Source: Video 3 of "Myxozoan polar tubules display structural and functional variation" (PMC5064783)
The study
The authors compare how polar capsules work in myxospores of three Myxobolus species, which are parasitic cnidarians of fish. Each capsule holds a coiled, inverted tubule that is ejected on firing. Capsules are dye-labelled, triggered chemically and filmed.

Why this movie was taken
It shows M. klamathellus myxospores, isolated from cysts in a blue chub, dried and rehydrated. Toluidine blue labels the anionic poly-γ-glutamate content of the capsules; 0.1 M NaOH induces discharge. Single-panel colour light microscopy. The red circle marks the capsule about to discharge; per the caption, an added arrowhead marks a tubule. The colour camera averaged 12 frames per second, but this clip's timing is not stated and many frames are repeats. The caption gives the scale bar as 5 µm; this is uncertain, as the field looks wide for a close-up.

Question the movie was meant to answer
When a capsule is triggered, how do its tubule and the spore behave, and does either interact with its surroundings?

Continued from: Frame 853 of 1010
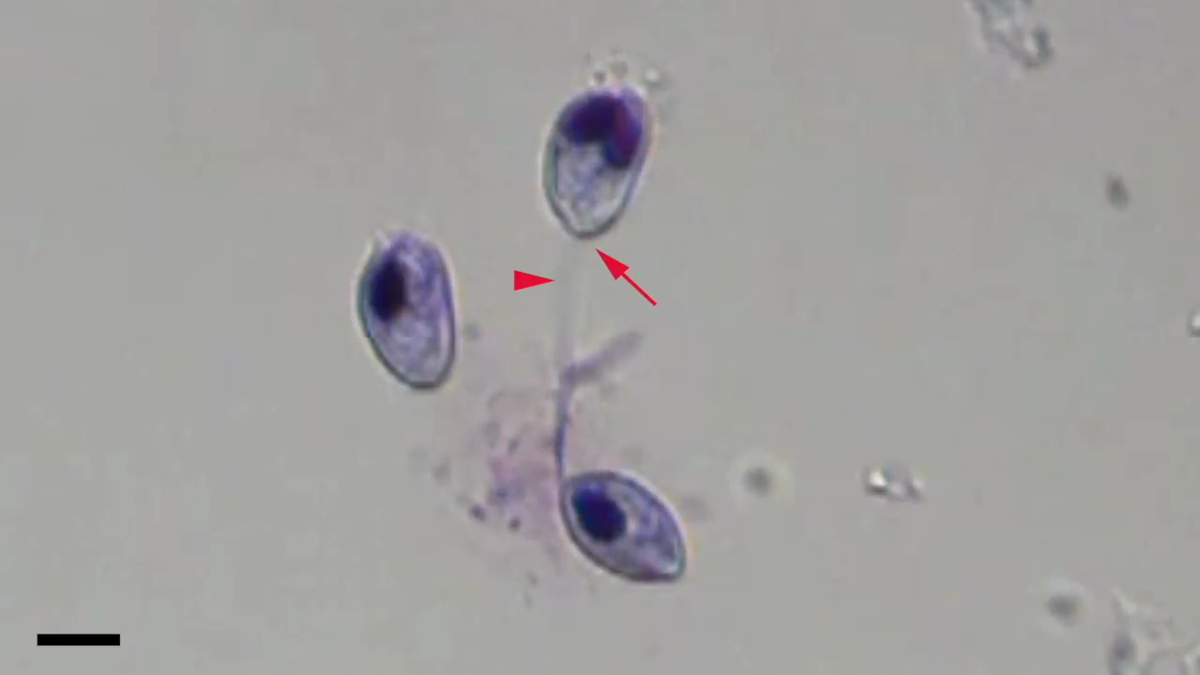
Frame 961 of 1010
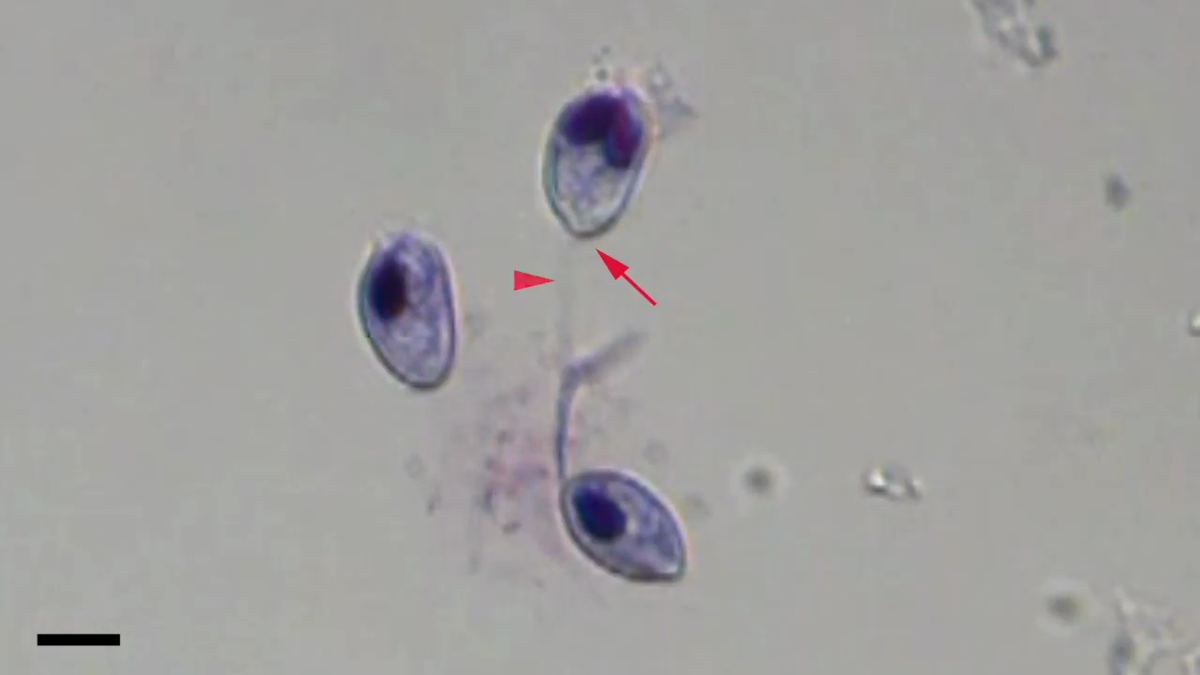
The contracted tubule keeps holding its spore in place while the capsule contents it shed go on dispersing. The stretch from the front pole to the fork and the side arm keep their shape, so there is no sign of re-extension, release or further pulling. The metachromatic haze thins steadily, and its clumps shift and fade, some moving away from the spore while free particles elsewhere stay put. This fits a polyanion gel swelling and dissolving in the medium rather than being washed away.

The far tubule stays pale, and over most of its length its contrast holds steady after the earlier loss; it dims further only next to the fork. Its contents have therefore probably finished draining from most of that stretch, unless slight defocus hides more change.

The pale material already beside the uppermost spore's front pole grows through the interval. It is probably drifting debris, since both capsules remain densely stained and no tubule emerges, though slow leakage can't be excluded. That spore has stopped turning, so whether it anchors the tip is still unproven. The fired spore's second capsule also remains loaded.

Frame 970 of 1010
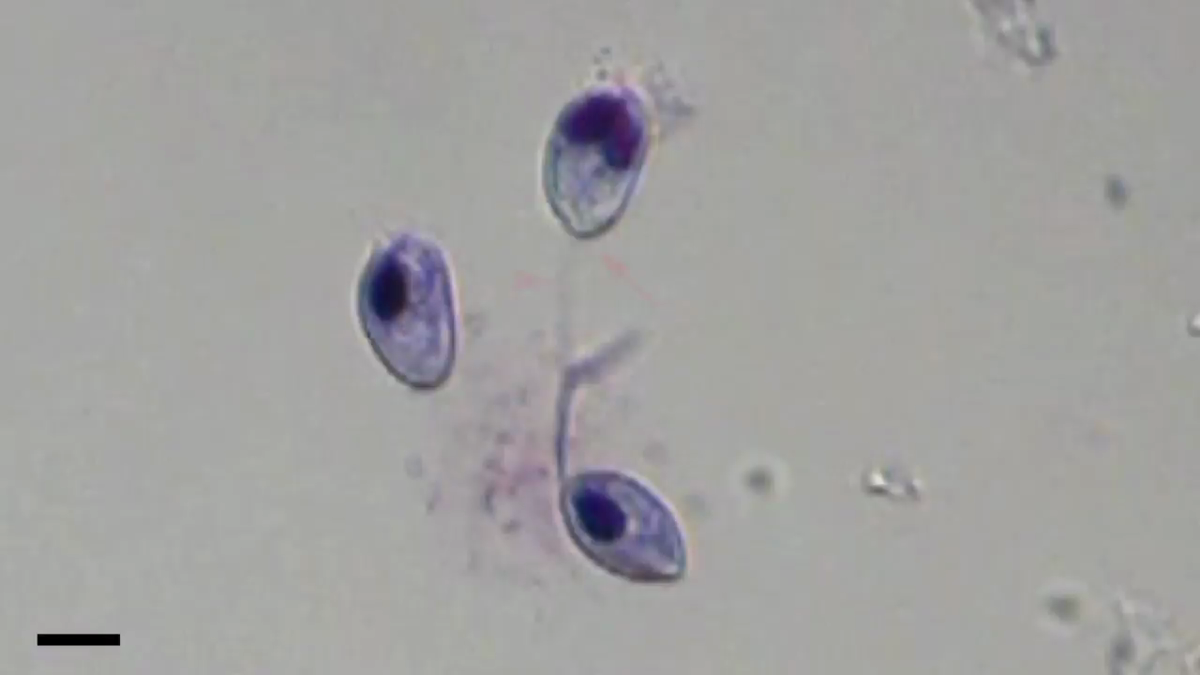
The contracted tubule still holds its spore in place, and neither the tubule nor any of the three spores visibly changes over this short interval; only the added arrow and arrowhead fade out. The stretch from the front pole to the fork keeps its shape, as does the side arm, so there is still no re-extension, release or further pulling. The shed haze and its clumps stay beside the fired spore with at most slight shifts, as expected for a loose polyanion gel that disperses slowly in still medium.

The far tubule remains as a faint, continuous line running from the fork to the rear of the uppermost spore. It is pale, probably through emptying, thinning or defocus, but it has not visibly broken and does not fade further here. The pale material by the uppermost spore's front pole looks looser, while both its capsules stay densely stained, which favours debris over a discharge. That spore is still, so the anchor remains unproven.

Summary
Each *Myxobolus klamathellus* spore carries two polar capsules, whose inverted tubules are probably everted by stored osmotic pressure. In NaOH, the circled spore began with both capsules stained and loaded (frame 121). One opened and a short stub emerged (199), then the tubule extended to about eight spore lengths in a single step (205), and the fired capsule lost about half its stain. The tubule then shortened, straightening first near the spore (217) and then hauling it about two spore lengths forward (226), while the capsule emptied further and metachromatic material spread around the front pole. By 307 the tubule had drawn in its slack, formed a side arm and stopped contracting.

The slow-motion replay from 430 shows the same discharge: stub by 547, full extension by 580, first shortening by 592, release of stained material by 616 and the long pull by 637. The contracted state then persisted to 970 while the shed material dispersed. The second capsule stayed loaded. Times are frame numbers; real durations are unknown because of repeats and editing.

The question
The movie answers this partly. It shows clearly that the tubule extends abruptly without visible spore recoil (199–205; 547–580), then shortens and pulls its own spore forward (217–307; 592–745). Stationary particles and the still nearer spore rule out bulk flow. The far end holds its place near the uppermost spore's rear while the spore is pulled toward it (628, 637, 745–970), so something probably anchors it. In a companion clip of this species, a tubule with a free end shortens toward a spore that stays put, the opposite of what happens here. The opening title, "Discharge & Anchorage", suggests the authors read it as anchorage too.

What it is anchored to is less certain. The uppermost spore turns by about 2–3° and shifts by under 2% of its length, several times faster from the first pull than before it, and stops soon after the slack is drawn in; the nearer spore barely turns. This modestly favours a link to that spore, but it was already turning slowly and was never dragged, so the glass remains possible. The tubule sweeps clear of the nearer spore without disturbing it. One discharge in NaOH cannot show how spores attach to a host, though in some *Myxobolus* contraction is thought to bring the spore's apical end against the host (PMC8684318).

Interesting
First, the fired capsule empties in stages: about half its stain leaves as the tubule everts (580), about 70% has left by the first shortening (592), and stained tufts appear along the proximal tubule as the spore is hauled forward (616–628). Part of the load may travel into the tubule before leaking out. Some *Myxobolus* release contents through lateral pores (PMC8684318), which would fit the proximal tufts. I am fairly sure of the order, less of the amounts, because the coiled tubule may itself carry stain. High-speed imaging with a fluorescent polyanion probe would test this.

Second, the contracted tubule keeps a side arm and fork (307, 745–970), with a faint stretch beyond. The arm may be a collapsed loop, so folding as well as wall contraction could shorten the tubule. This is a guess; electron microscopy of fixed, contracted tubules would test it.

Third, one capsule fires while its partner stays loaded through 970. Capsules may have separate thresholds or plugs, giving a spore a second attempt. The observation is firm for this spore, but the function is speculative. Scoring firing intervals within many spores across trigger doses would test independence.

